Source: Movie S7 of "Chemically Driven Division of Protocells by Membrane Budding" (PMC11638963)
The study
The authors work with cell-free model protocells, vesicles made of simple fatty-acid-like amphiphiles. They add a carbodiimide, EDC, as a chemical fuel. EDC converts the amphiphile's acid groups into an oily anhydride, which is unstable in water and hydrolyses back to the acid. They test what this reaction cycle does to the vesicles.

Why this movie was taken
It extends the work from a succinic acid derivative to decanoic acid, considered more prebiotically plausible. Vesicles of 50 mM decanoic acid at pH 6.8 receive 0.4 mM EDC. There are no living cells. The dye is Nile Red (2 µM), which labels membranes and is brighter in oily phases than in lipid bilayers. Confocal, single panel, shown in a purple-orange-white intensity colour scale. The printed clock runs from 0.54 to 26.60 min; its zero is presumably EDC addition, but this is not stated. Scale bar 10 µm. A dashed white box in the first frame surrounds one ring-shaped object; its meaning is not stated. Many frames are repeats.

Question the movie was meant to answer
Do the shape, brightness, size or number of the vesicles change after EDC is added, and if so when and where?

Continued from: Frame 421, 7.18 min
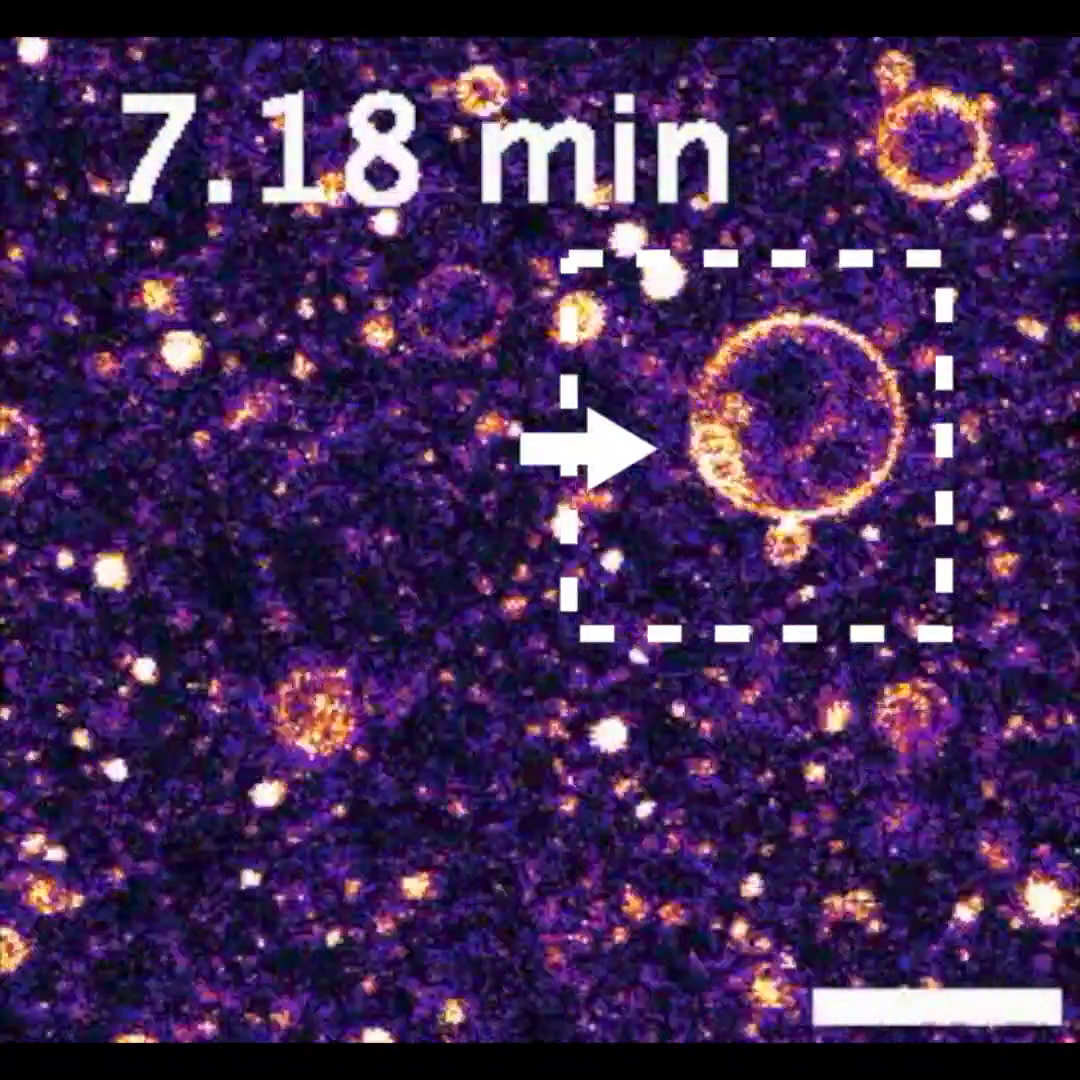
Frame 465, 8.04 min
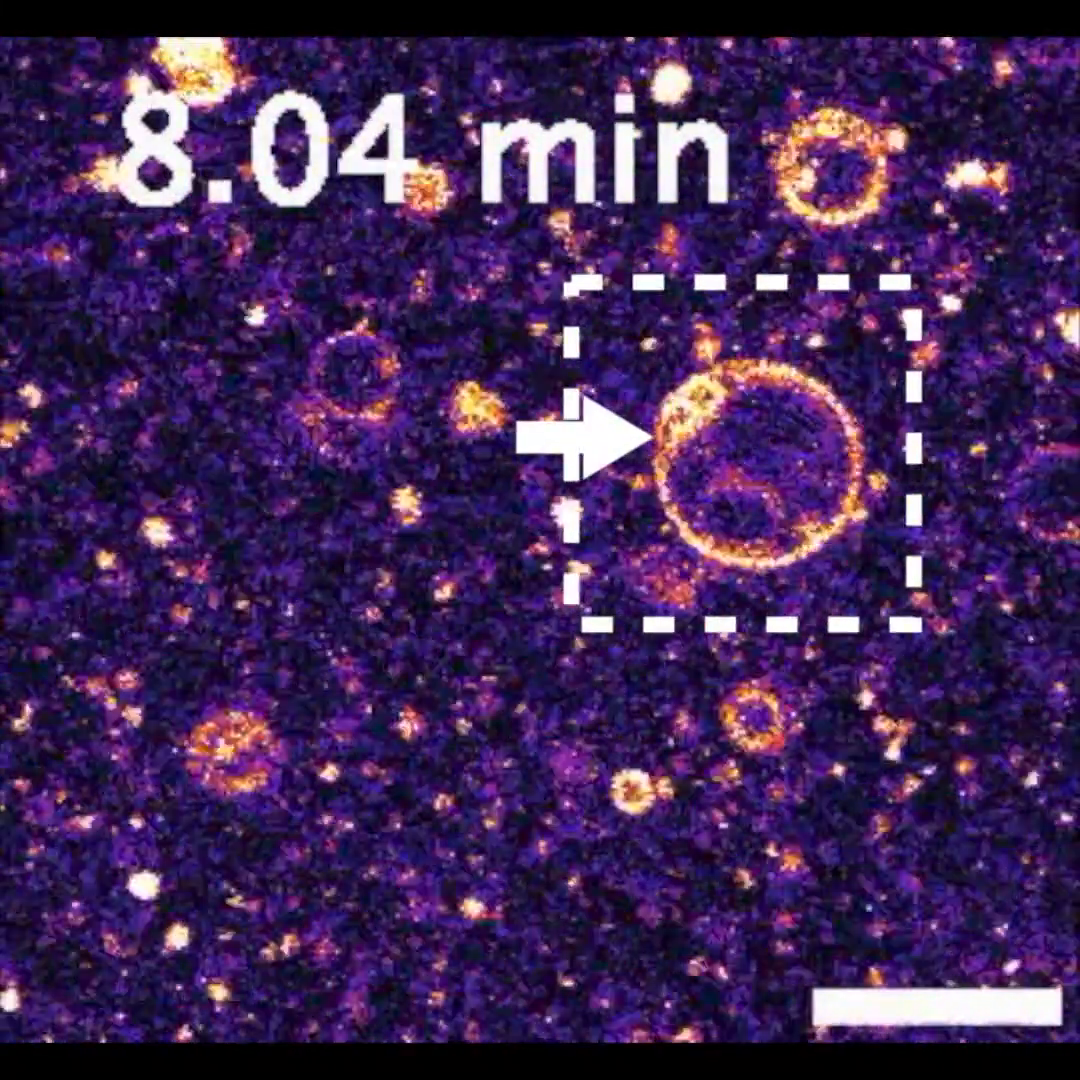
The boxed protocell is turning as a unit, carrying its vesicle cluster and the membrane inside its lumen with it. The cluster travels about 65° around the rim, nearly half of it after 7.86 min, and the dim inner membrane tilts the same way by a similar amount. That favours whole-vesicle rotation over the cluster sliding through fluid membrane. Thermal tumbling or flow could drive it; nothing points to fuel.

The cluster keeps its small, dimmer compartments between bright Nile Red-labelled walls and shows no clear growth, so it remains packed vesicles rather than a uniform oil pool. By 7.86 min the inner membrane again arches over a rounded space, the smaller enclosed vesicle.

A bright body about 1 µm across crosses the lumen's section at 7.42-7.60 min, is out of it at 7.64-7.74 min and is back at 7.82-7.98 min, always within the larger compartment, consistent with a mobile inclusion trapped there. The vesicle I called docked is no longer at the rim by 7.30 min, so that contact was probably only transient. The outer boundary stays closed, just over 8 µm across.

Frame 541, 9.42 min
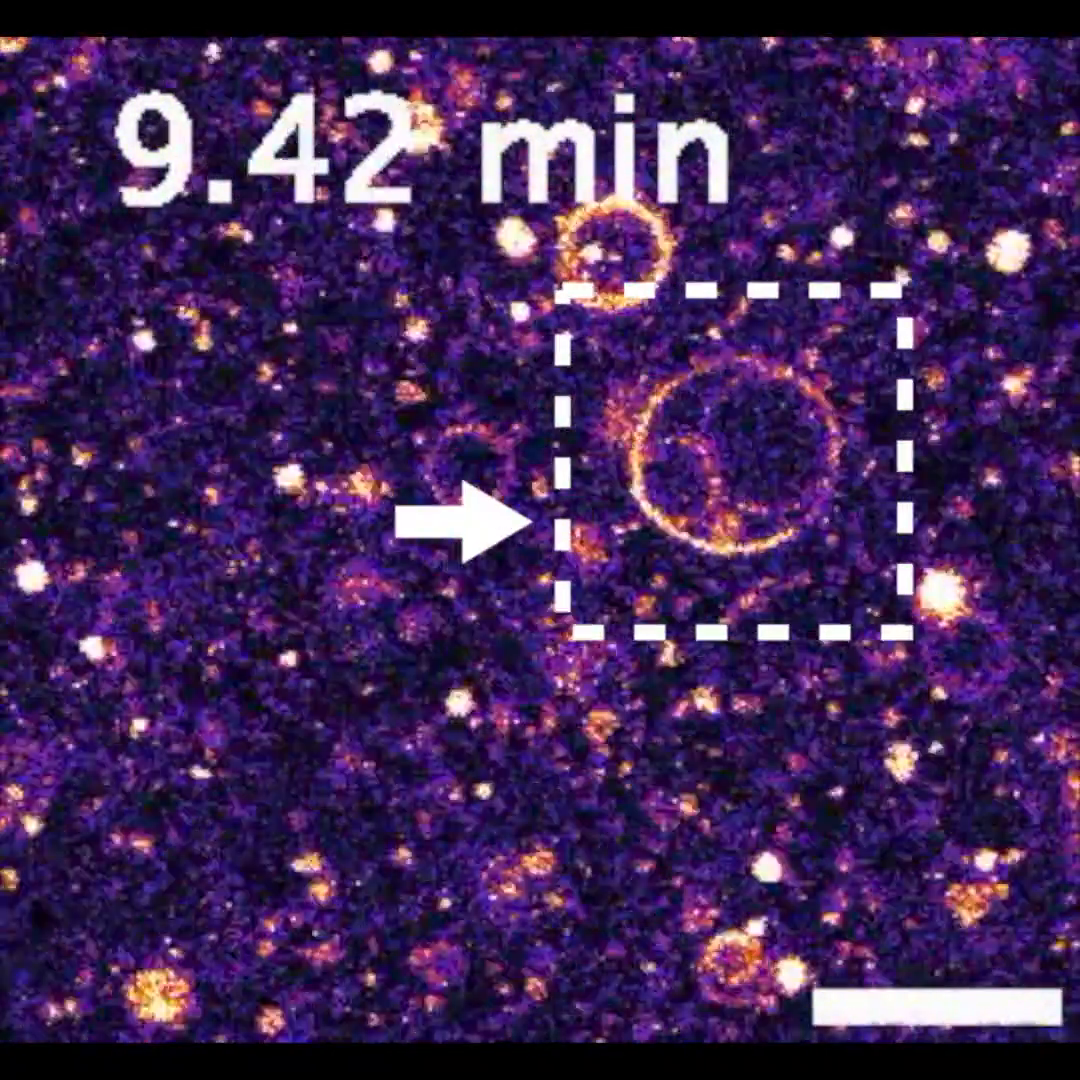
The protocell abruptly loses its vesicle cluster and begins to lose the bright outer part of its wall, while a closed membrane about 8 µm across remains. Through 9.28 min the cluster stays on the same shoulder after a brief swing at 8.26 min, ending as a compact, evenly bright lens. At 9.32 min it is absent from that shoulder, and a bright clump lies against the outer face further round the rim.

By 9.42 min the bright Nile Red-labelled layer covers only about half of the circumference, as an arc, and the rest of the rim is faint. The diameter barely changes, enclosed membranes do not dim and the density of small particles stays the same, so focus and bleaching do not explain it. The outer bilayers seem to have opened and to be pulling back toward one side; a retracting oil film could look similar. What triggered it is not reported. A small thick-walled vesicle already lay just outside at 9.10-9.16 min, so the clump may be that neighbour rather than the cluster, and the detachment itself is not resolved.

Inside, the smaller enclosed vesicle, a little over 3 µm across, is an arch against the outer wall, and the larger one's ring, about 6 µm across, becomes clear from 9.32 min.

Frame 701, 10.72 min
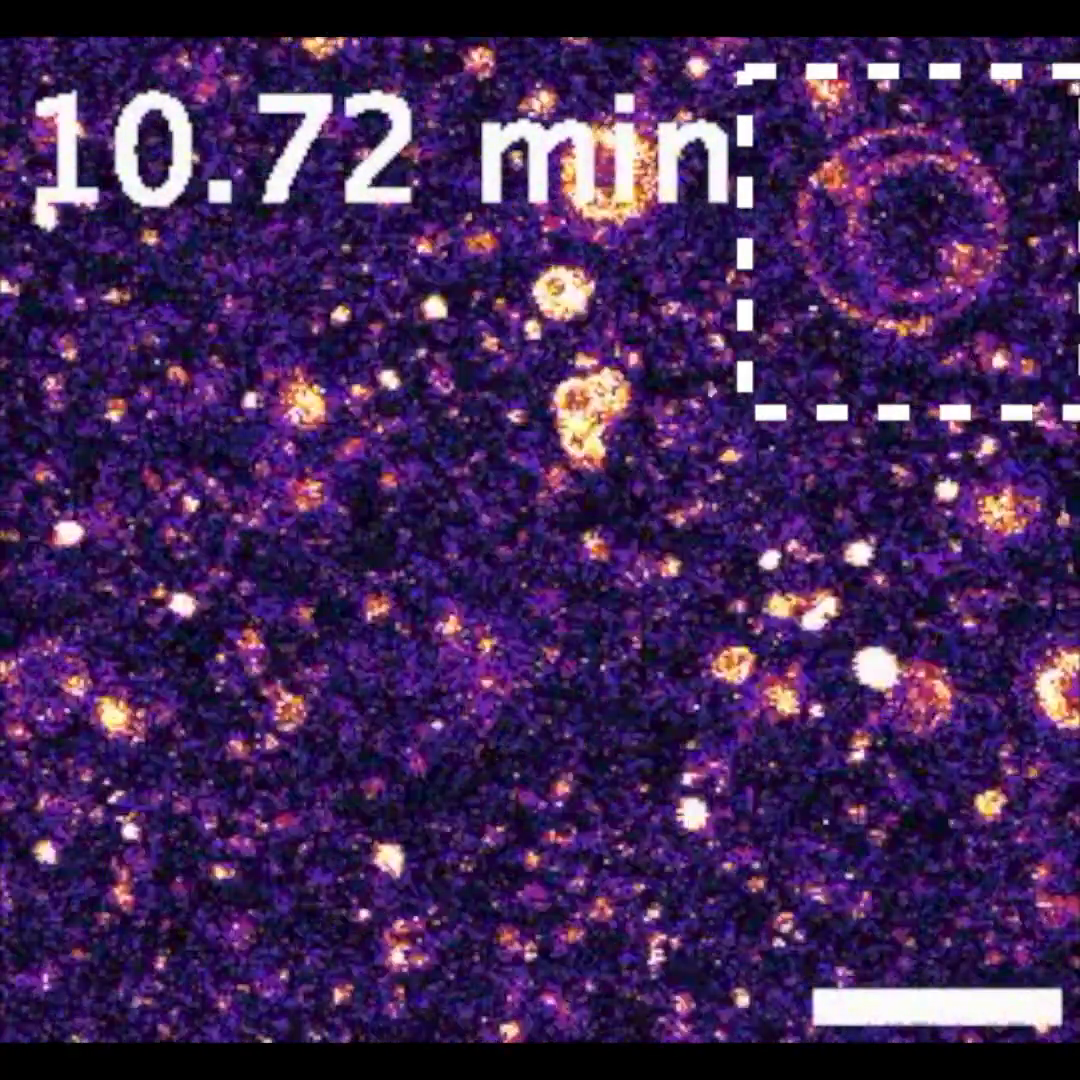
The protocell finishes stripping its bright outer layer and leaves beside it a group of small vesicles, which the authors label "Daughter vesicles". The bright arc covers under half the rim at 9.50 min and is gone by 9.60 min. The remaining rim is still about 8 µm across but only about a third as bright, or less, matching the walls of the enclosed vesicles, which do not dim. Several bilayers were therefore probably lost and about one is left.

Looped fragments lie against the rim near one end of the receding arc at 9.50 min. A cluster with several Nile Red-labelled walls lies beside it by 9.94 min, and at 10.08 min about five compartments, each roughly 2 µm across, are distinguishable. Single-walled, five would need about 30% of one outer layer's area, so the shed layer and the old cluster could supply them; any anhydride contribution is not reported. The gap from the mother widens to about 2 µm, then, if the same group is followed, to roughly 9 µm by 10.72 min. A neighbour also drifts away, so flow or diffusion could drive the separation.

At 9.54-9.98 min two enclosed vesicles, about 3.3 and 5.7 µm across, lie side by side in the mother. The interior then blurs, and by 10.62 min only the larger, about 6 µm across, is clear.

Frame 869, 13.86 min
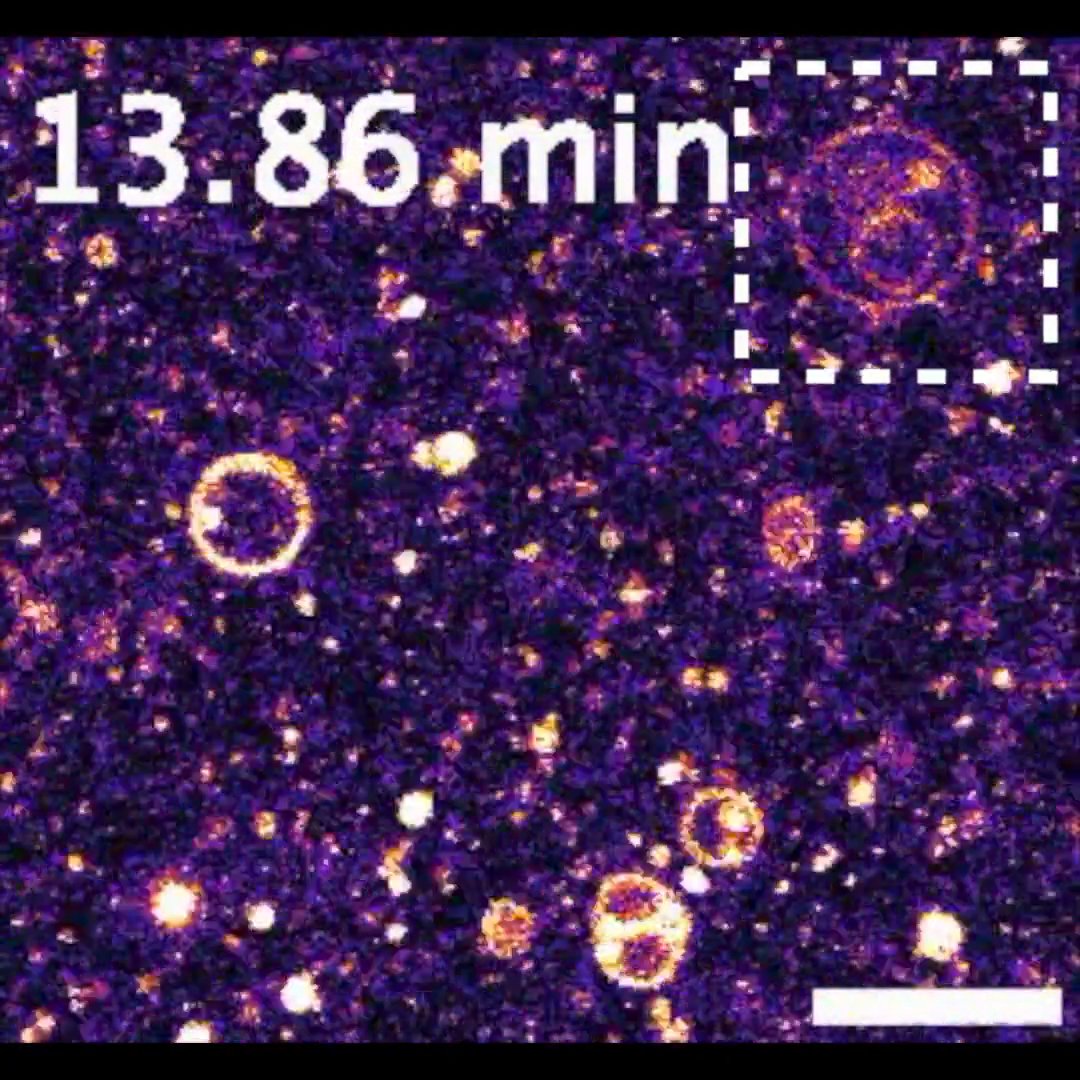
The mother protocell now behaves as a vesicle within a vesicle, and it does not visibly divide again. From 11.28 to 13.34 min a closed Nile Red-labelled ring, about 6.2 µm across, lies inside an outer membrane of nearly 8 µm. It shifts from one side toward the centre, so it is a separate, mobile compartment, very probably the larger of the two enclosed vesicles seen before and during the shedding, now slightly wider. The bright body about 1 µm across still moves in and out of the section within it. The smaller enclosed vesicle is no longer distinct; it may have merged with the larger one or lie out of plane, and neither is seen.

By 13.86 min the outer profile narrows to about 7.5 µm and the interior shows a smaller arch and bright patches, perhaps the smaller vesicle again. The hazy interior from 13.46 min comes with a brief rise in small particles in view, so an off-centre cut is likelier than shrinkage.

The rim stays as faint as the inner wall even in wide sections, as expected if only about one bilayer was left. The daughters can no longer be identified. A neighbour with a bright crosswall could be dividing, or could simply be paired vesicles.

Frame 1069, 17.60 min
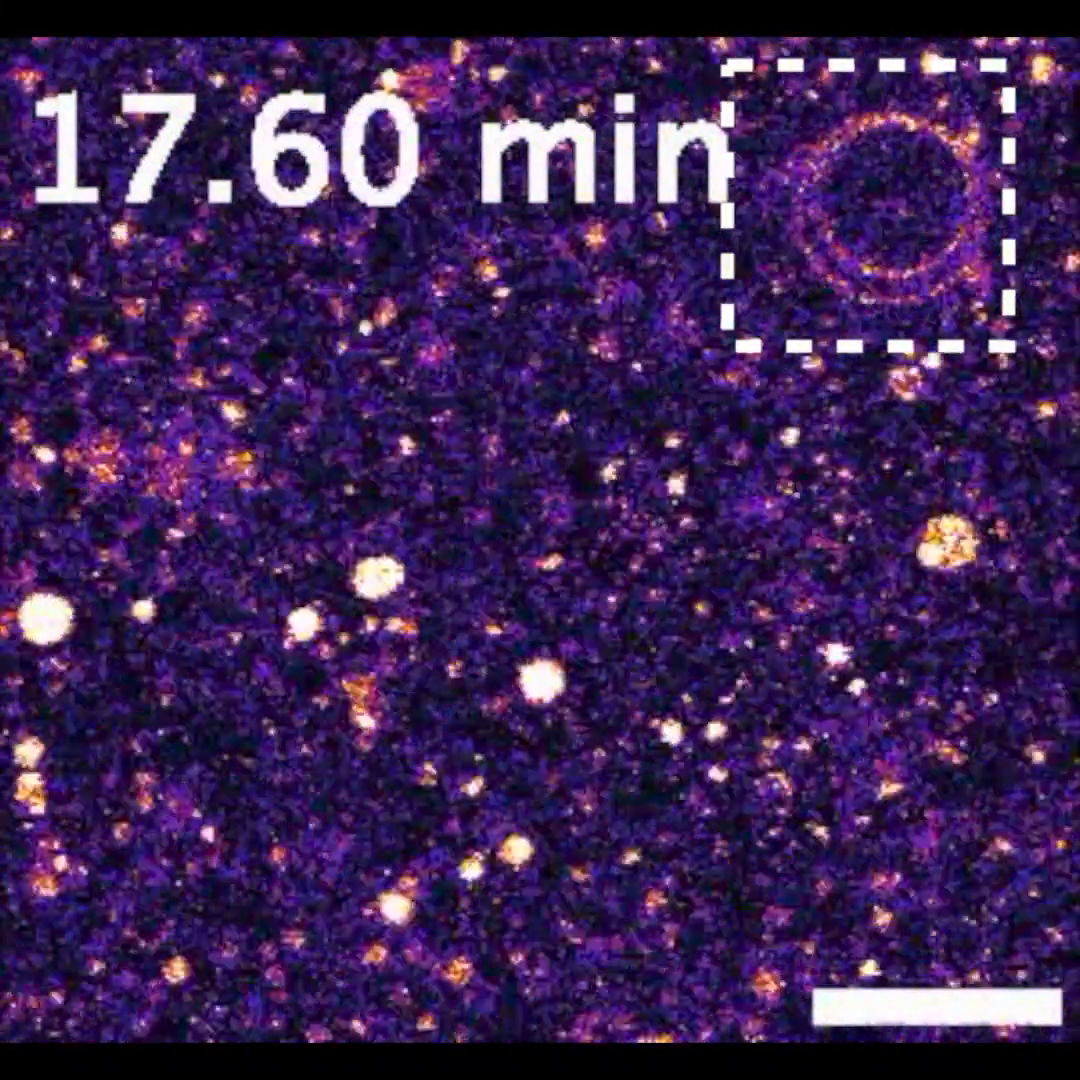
The mother protocell settles into a stable vesicle-in-vesicle state, with no visible budding or division. From 14.46 min a clean, round Nile Red-labelled ring, about 6.3 µm across, fills most of the lumen. It lies against one side of the outer membrane until about 17.00 min, then near the opposite side by 17.60 min, so it is a free compartment rather than an infolding. The outer profile is again 7.5-7.9 µm, which supports an off-centre cut at 13.86 min over marked shrinkage. The small bright inclusion keeps crossing the section, always within the inner ring, so that vesicle still holds its contents.

This compartment did not arise after the daughters left. A dark compartment about 6 µm across, holding a similar mobile body, was already enclosed by 4.84 min, and its faint wall was simply overshadowed by the much brighter rim. The inner and outer membranes are now about equally faint, as expected if each is about one bilayer thick.

The ringed neighbours leave the plane by 14.46 min, and compact bright spheres about 2 µm across are present at 17.60 min. Drift or settling could explain this, so it does not show vesicles turning to oil.

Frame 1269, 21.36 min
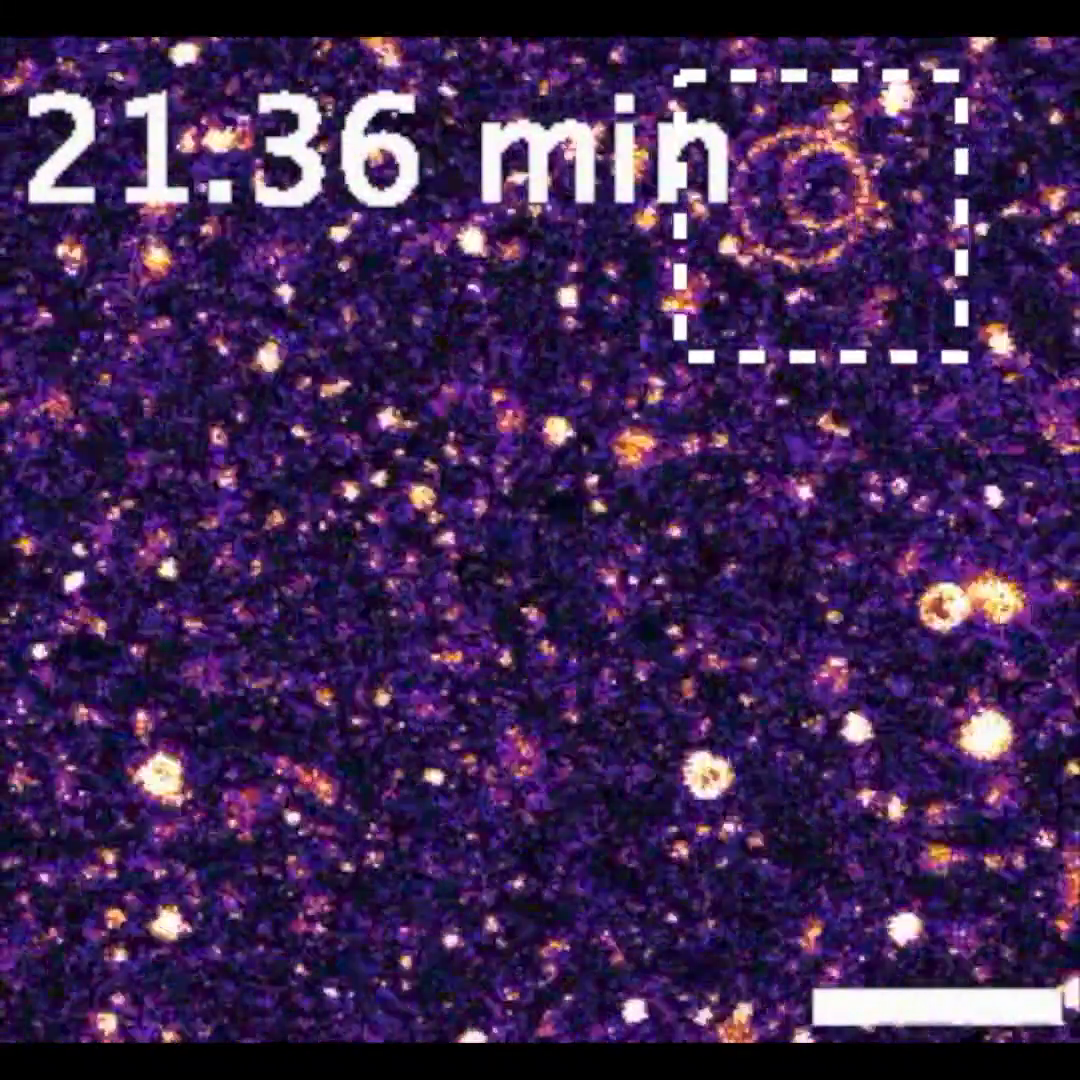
The mother protocell stays a vesicle within a vesicle, but its whole profile abruptly becomes smaller. Through 19.50 min the two Nile Red-labelled rings are about 7.6 and 6.3 µm across. At 19.62-19.84 min small bright bodies lie around the rim and its outline becomes uneven. At 19.92 min a small, irregular profile lies in its place, and from 19.96 min clean rings about 5.4 and 3.3 µm across persist to 21.36 min.

Whether this is real loss is unresolved. One section about 3 µm from the equator would give roughly both diameters, and more small particles enter the plane from about 19.6 min. Yet the mother's profile is still wide as the particles increase, and the outer ring then keeps its width within about 0.1 µm; such an oblique cut would change by about 2 µm for each micrometre of vertical drift, so the vesicle would have to be held at a fixed height. Real loss would mean rupture and resealing within about 7 s, and no debris cloud is visible.

The inclusion about 1 µm across remains within the inner vesicle from 18.24 to 19.68 min, moving in and out of the section. A vesicle about 2 µm across sits near the mother at 20.74 min but is not seen budding. By 21.36 min two of the small, bright neighbours have dim centres, so some are thick-walled vesicles rather than oil droplets.

